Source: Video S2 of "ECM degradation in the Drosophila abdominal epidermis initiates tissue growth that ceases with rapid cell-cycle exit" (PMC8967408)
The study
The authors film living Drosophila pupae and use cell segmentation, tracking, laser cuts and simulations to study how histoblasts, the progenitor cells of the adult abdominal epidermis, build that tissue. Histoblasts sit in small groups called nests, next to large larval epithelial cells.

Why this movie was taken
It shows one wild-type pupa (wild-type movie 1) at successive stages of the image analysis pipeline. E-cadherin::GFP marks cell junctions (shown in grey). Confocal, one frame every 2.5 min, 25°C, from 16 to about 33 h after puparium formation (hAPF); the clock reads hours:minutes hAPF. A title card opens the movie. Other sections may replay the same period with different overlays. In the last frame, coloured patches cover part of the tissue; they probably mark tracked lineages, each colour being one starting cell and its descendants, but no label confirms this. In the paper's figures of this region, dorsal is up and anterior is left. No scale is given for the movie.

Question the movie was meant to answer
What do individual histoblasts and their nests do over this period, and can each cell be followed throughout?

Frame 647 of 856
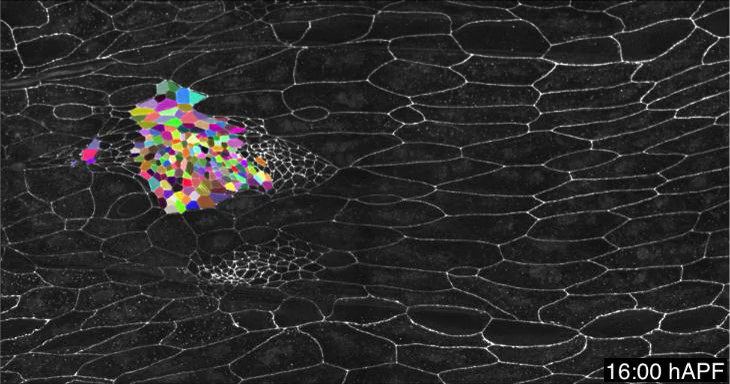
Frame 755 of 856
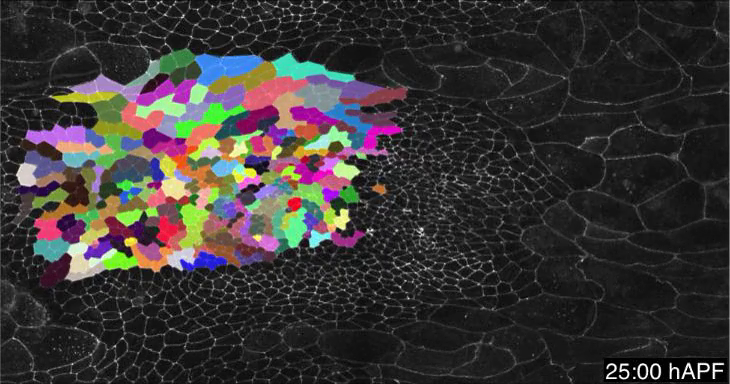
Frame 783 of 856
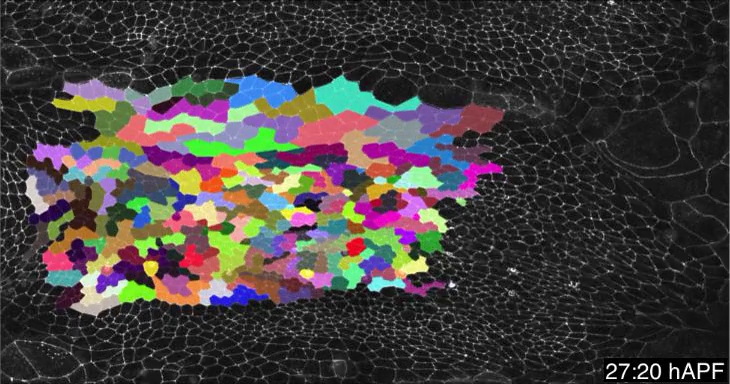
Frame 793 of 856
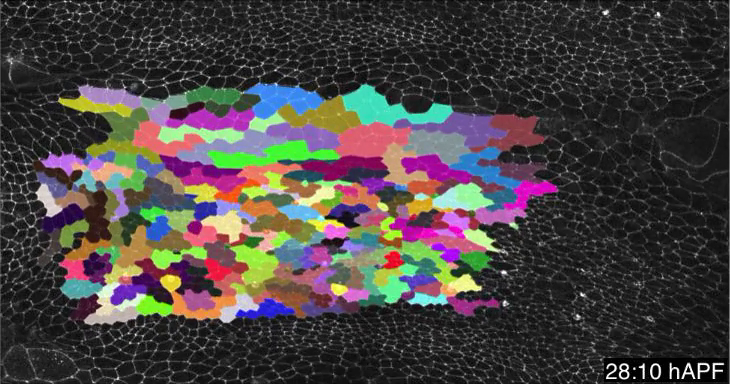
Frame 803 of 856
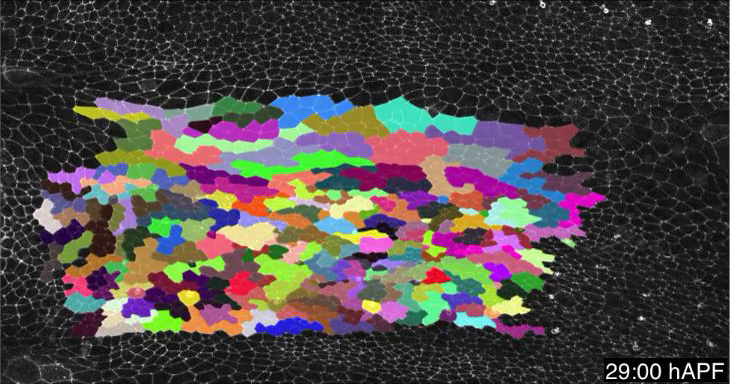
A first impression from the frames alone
One founder seems not to divide for about nine hours, becomes separated from the block, then disappears. At 16:00-17:00 this patch sits at the block's dorsal edge. By 23:10 uncoloured histoblasts separate it from the block, yet at 25:10 it is still about the size of one or very few cells while nearby founders form multicellular patches. It is absent at 27:10; the earlier note places its shrinkage between about 25:40 and 26:50. A quiescent histoblast that is later lost would be unusual in a proliferating nest. It could be a cell-cycle-arrested bristle precursor whose lineage is lost to tracking, a histoblast that delaminates, or an identity swap. Its loss is also hard to square with a filter requiring every cell to be accounted for at the end, unless a recorded loss counts.

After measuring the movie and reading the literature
"Non-dividing" founder rounds up twice, then is lost
A skin-progenitor cell that seemed never to divide before vanishing in fact rounded up as dividing cells do, twice, with the colour label staying on one small piece each time, and that last piece then shrank out of the cell sheet, a kind of loss the authors already count.

First, what this movie cannot settle: whether each rounding completed cytokinesis, whether the cell left basally or died, and whether the first division was entered in the authors' file. What follows rests on one track in one pupa.

Histoblasts in this nest divide about every four and a half hours, so a founder that stayed single for nine hours and vanished would be notable. The patch exists, at the posterior rather than the dorsal edge of the coloured block, and stays one cell wide.

One cell wide does not mean undivided. In the uncoloured replay in the same file, a large round dark cell of mitotic type lies under the label at 18:20-18:30 and again at 25:40. The label swells from about 70 to 301 pixels and drops to 56; later it swells from 66 to 203 and drops to 22. Two neighbouring families, measured the same way, grow six- to sevenfold. The simplest reading is that colour stayed on one daughter each time. The paper describes that tracking hazard and reports problems near divisions in 3-4% of tracks.

Two results count against a neat story. I could identify a clean sister pair in neither event. And 7.2 hours between roundings is in the far tail of this movie's cycle times. I looked for a third rounding, at five-minute sampling for most of the interval, and saw none; the label moves smoothly, with no step beyond about a cell radius. A swap onto a touching cell would pass that test, so I give it 30%. It would not rescue a quiescent founder, because the first rounding falls only two and a half hours into the movie.

The loss looks real. After the second rounding, E-cadherin over the small labelled piece rises from 18 to about 115 grey levels while its surroundings stay near 35, then fades by 26:50. Video S7, a second overlay of the same pupa, loses the cell by 26:25 and marks it as dividing, neither arrested nor a bristle precursor. My own earlier track to a lasting bristle spot needed a jump and ended on another labelled precursor.

The filter puzzle dissolves: the lineage set excludes cells that touch the image edge, not cells lost inside it. Such loss is plotted as a small extrusion term, and earlier live imaging, the nearest paper I opened, put delamination near 5% in mutant clones, not significantly different from wild type.

The apparent quiescence is therefore a labelling artefact, and the loss is of a known, counted kind. Nothing new is established. Whether cells are lost preferentially just after mitosis is untested.

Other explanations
(1) Quiescent founder: FOR label stays single-cell sized; AGAINST rounding at 18:20-18:30 and 25:35-25:45 in unlabelled images. 3-5%. (2) Identity swap between the roundings: FOR 7.2 h interval, rare in movie 1, and doubled label area at 19:40-20:00; AGAINST smooth label motion, no step residual above 5 px, although a swap to a touching cell could pass that test. 30%; it would leave the founder dividing at 18:35. (3) Bristle precursor (SOP): FOR the long interval and bright focus; my first forward track reached a lasting bristle spot. AGAINST a second track had to jump at 26:50, and Video S7 marks that later spot as a different SOP and this cell as 'dividing', never SOP. 8%. (4) Failed second division with the rounded cell expelled: FOR fast collapse, no clean sister; AGAINST labelled piece of about 20 px persisting 20-30 min. 15%. (5) Colour lost while the cell stays at the surface: FOR crowded junctions, fast tissue flow; AGAINST collapse to a focus that fades and loss in both overlays, which share tracking. 15%.

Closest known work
Nearest opened: PMC2672598 (Ninov 2009): 5% of egfr-clone histoblasts delaminated, not significantly different from wild-type clones; in another experiment all wild-type cells divided within 12 h (21% once, 79% twice). Same: occasional histoblast loss, universal division. Differs: clones rather than a lineage mosaic; the passages I read give no timing relative to mitosis. PMC8967408 (opened, source): same pupa, low extrusion and tracking-error classes reported; this cell not singled out. PMC9233712 and PMC10323232 (openings only, not opened): extrusion of dying cells in pupal notum. Left as new: nothing established; only the untested question of loss soon after mitosis.

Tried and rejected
Non-dividing reading dropped after overlay on unlabelled frames. SOP reading pursued, then rejected. My first impression that Video S7 left the cell uncoloured was wrong; local registration (correlation 0.59) found it coloured. Global Video S7 registration failed (correlation 0.04); skeleton-panel fits were poor until scale 0.99 gave 0.45-0.58. Full-rate decoding of mmc4 was refused. Watershed over-segmented and identified no sister pair. Search for isolates in wild types 2-4 unusable. Added on review: search for a third rounding between the two (none seen), label continuity test (passed, not decisive), and Figure S6A, which counts against a single 7.2 h cycle.

